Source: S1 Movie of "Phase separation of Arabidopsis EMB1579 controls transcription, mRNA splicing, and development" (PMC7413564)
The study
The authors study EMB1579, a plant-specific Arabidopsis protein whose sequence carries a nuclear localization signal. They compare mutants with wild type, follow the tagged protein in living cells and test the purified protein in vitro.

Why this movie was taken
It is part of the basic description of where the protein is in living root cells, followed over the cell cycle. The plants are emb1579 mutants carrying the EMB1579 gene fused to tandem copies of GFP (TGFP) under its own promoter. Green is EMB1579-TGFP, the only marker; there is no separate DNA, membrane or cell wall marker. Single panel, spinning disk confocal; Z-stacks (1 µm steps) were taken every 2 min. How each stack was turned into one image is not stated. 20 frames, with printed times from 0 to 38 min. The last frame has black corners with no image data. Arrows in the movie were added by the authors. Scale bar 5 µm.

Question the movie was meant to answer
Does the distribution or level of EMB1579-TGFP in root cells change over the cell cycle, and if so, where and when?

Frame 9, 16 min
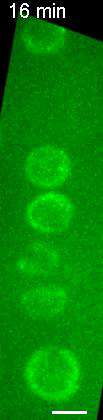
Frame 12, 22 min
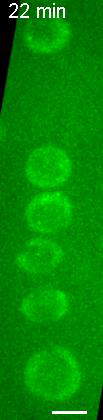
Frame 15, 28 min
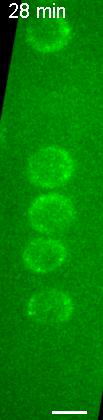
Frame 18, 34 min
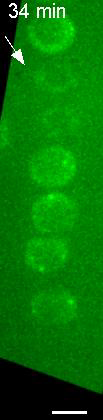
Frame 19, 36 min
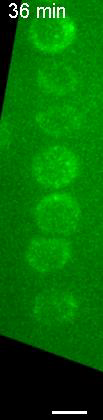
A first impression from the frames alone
Discrete bright EMB1579 spots become distinct in daughter nuclei only after bulk signal has returned. Seen: the mitotic haze shows no spots above its noise. The daughters are lobed or unevenly bright at 14-22 min, and small distinct spots near the rim are clearest from about 28 to 34 min, well over 10 min after the nuclei became recognisable. Inference: EMB1579 may form concentration-dependent nuclear bodies that dissolve when the protein is diluted at breakdown and re-form once import passes a threshold. Mitotic phosphorylation, or nucleation at transcription sites resuming in G1, are alternatives. Noise and focus limit confidence.

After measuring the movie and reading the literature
Protein spots sharpen late in two daughter nuclei
In the one cell division that could be followed long enough, the plant protein EMB1579 refilled both new nuclei first and bright spots stood out about 14 minutes later, but a non-dividing nucleus showed a similar change, so the delay is suggestive and its cause untested.

When these root cells divide, EMB1579 leaves the nucleus and then refills the daughters. The first reader saw discrete spots only well after refilling and proposed a concentration threshold.

First, what is missing. Only one division is followed long enough, giving two sister nuclei. The second pair is smooth for 4 min and the movie ends. Neither other in vivo movie contains a division. There are no Z-stacks, calibrated concentrations or perturbations.

What is seen: in 2 of 2 older daughters the strongest spot rises at 28 min, from residuals of 16-36 to 31-63. A separate band-pass measure agrees, with full separation in D1 and overlap in D2. Over the same minutes three interphase nuclei change little on average (-0.3 to +7.0 against +21.5 and +17.8). Strong spots injected into the earlier daughters are recovered in 96% of trials, but moderate ones in only 22-61%. The haze of 3 of 3 mitotic cells holds no strong spots in 17 frames; added spots of amplitude 55 were found there in 135 of 136 trials, weak ones never. Bulk was largely back earlier: D1 74-78% of its maximum at 18-20 min, D2 at its maximum at 18 min.

What counts against a delay: nucleus A makes a similar residual step without dividing; A and Top jump at 24-26 min, just before the daughters; interphase nuclei drift upward too; bulk-normalised scores are weaker; and bright patches already sit at some later spot sites by 14-16 min. Bodies average 0.31 µm with 1 µm Z steps, so they can move in and out of the sampled plane. I put a true lag at about 50%.

The threshold is not shown. D2's brightest spot comes while its bulk is falling, and the bright pre-mitotic nucleus Bot never reaches the strong-spot level in 13 frames. But spot score does track bulk in A and weakly in D1, and bright nucleus Top is spotty. Phosphorylation and transcription are untested.

The paper's Fig 2C prints this sequence with arrows for loss and return of nuclear signal only. Its Fig 4A places EMB1579 bodies with SC35 and U1-70K, and human speckles are known to dissolve in mitosis under kinase control, while AS2 in plant cells behaves oppositely. What is left as new is a possible lag, in one division, of a familiar kind of cycle.

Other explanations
1. Out-of-plane sampling and flicker: 40%. For: bodies average 0.31 µm, Z step 1 µm; A's residual ranges 18-50 in interphase and steps without mitosis; A and Top jump at 24-26 min; D1, D2, A and B all weaken at 36 min. Against: over the same minutes A, B and Top change little on average while both daughters rise. 
2. Concentration threshold as sole cause: 15%. For: 33 nM nuclear estimate against 25 nM in vitro; spot score tracks bulk in A (rho 0.68, p = 0.001) and weakly in D1 (0.52, p = 0.07), although focus would do the same; Top at 0-10 min is bright (53-65) and spotty (36-41). Against: D2's bulk peaks at 18 min (44) with score 25, and its brightest spot (63) comes at bulk 32; D2 rho -0.09; pre-mitotic Bot has bulk 61-66 at 0-6 min and reaches 40 in 0 of 13 frames, though it does hold peaks of 30-36. Brightness is not calibrated concentration. 
3. Delayed dephosphorylation or renewed transcription: fits a lag at flat or falling bulk; untested, no probability separable from 1 lag. 
4. Early patches sharpening in place, not new assembly: cannot be separated; D2's right site and D1's left site are bright from 14-16 min. 
5. Noise: under 3%. Residual maps repeat frame to frame (0.58 D1, 0.64 D2) more than when mirrored (0.24, 0.46).

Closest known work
Nearest opened: PMC13561874 (passages): human nuclear speckles dissolve in mitosis through CDK1, CLK and DYRK3. Same: a splicing-linked body lost in mitosis. Differs: human cells; no plant protein and no timing of body return against bulk import in the passages read. 
PMC7413564, source (passages; figures): interphase bodies and loss of nuclear signal at breakdown. Not reported: when bodies return. 
PMC3428529 (passages): AS2-YFP in BY-2 cells, opposite behaviour: bodies in all mitotic cells, about 90% of interphase cells without. 
PMC3757082 (passages): RSA1, a nuclear protein retrieved by the EMB1579/RSA1 search; nothing on bodies in mitosis in passages read. 
PMC8621359 (opened, no match for DYRK3 or speckle). 
Abstract or opening only: PMC7045071, PML bodies disassemble in mitosis and reassemble after division; PMC4464288, Cajal body assembly depends on the cell cycle. 
What is left as new: only a possible lag of strong EMB1579 bodies behind bulk return, in one division. Ten searches found no report of it.

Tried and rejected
Counts of weak peaks (residual >=12) showed no late rise and do not support the claim. Dividing by bulk weakened it (D1 p = 0.055; interphase B also rose). Gaussian fits hit the 2 µm bound on rims in early frames, so only narrow late fits are quoted. Weak injections were poorly recovered in early daughters (40: 22%, 55: 61%) and in haze at 30 (0 of 136), so weak early spots are not excluded. My earlier statement that neighbours did not step up is narrowed: A and Top did, one frame earlier; only the averages over the same windows are flat. General refocusing is rejected by edge sharpness; slice sampling is not.

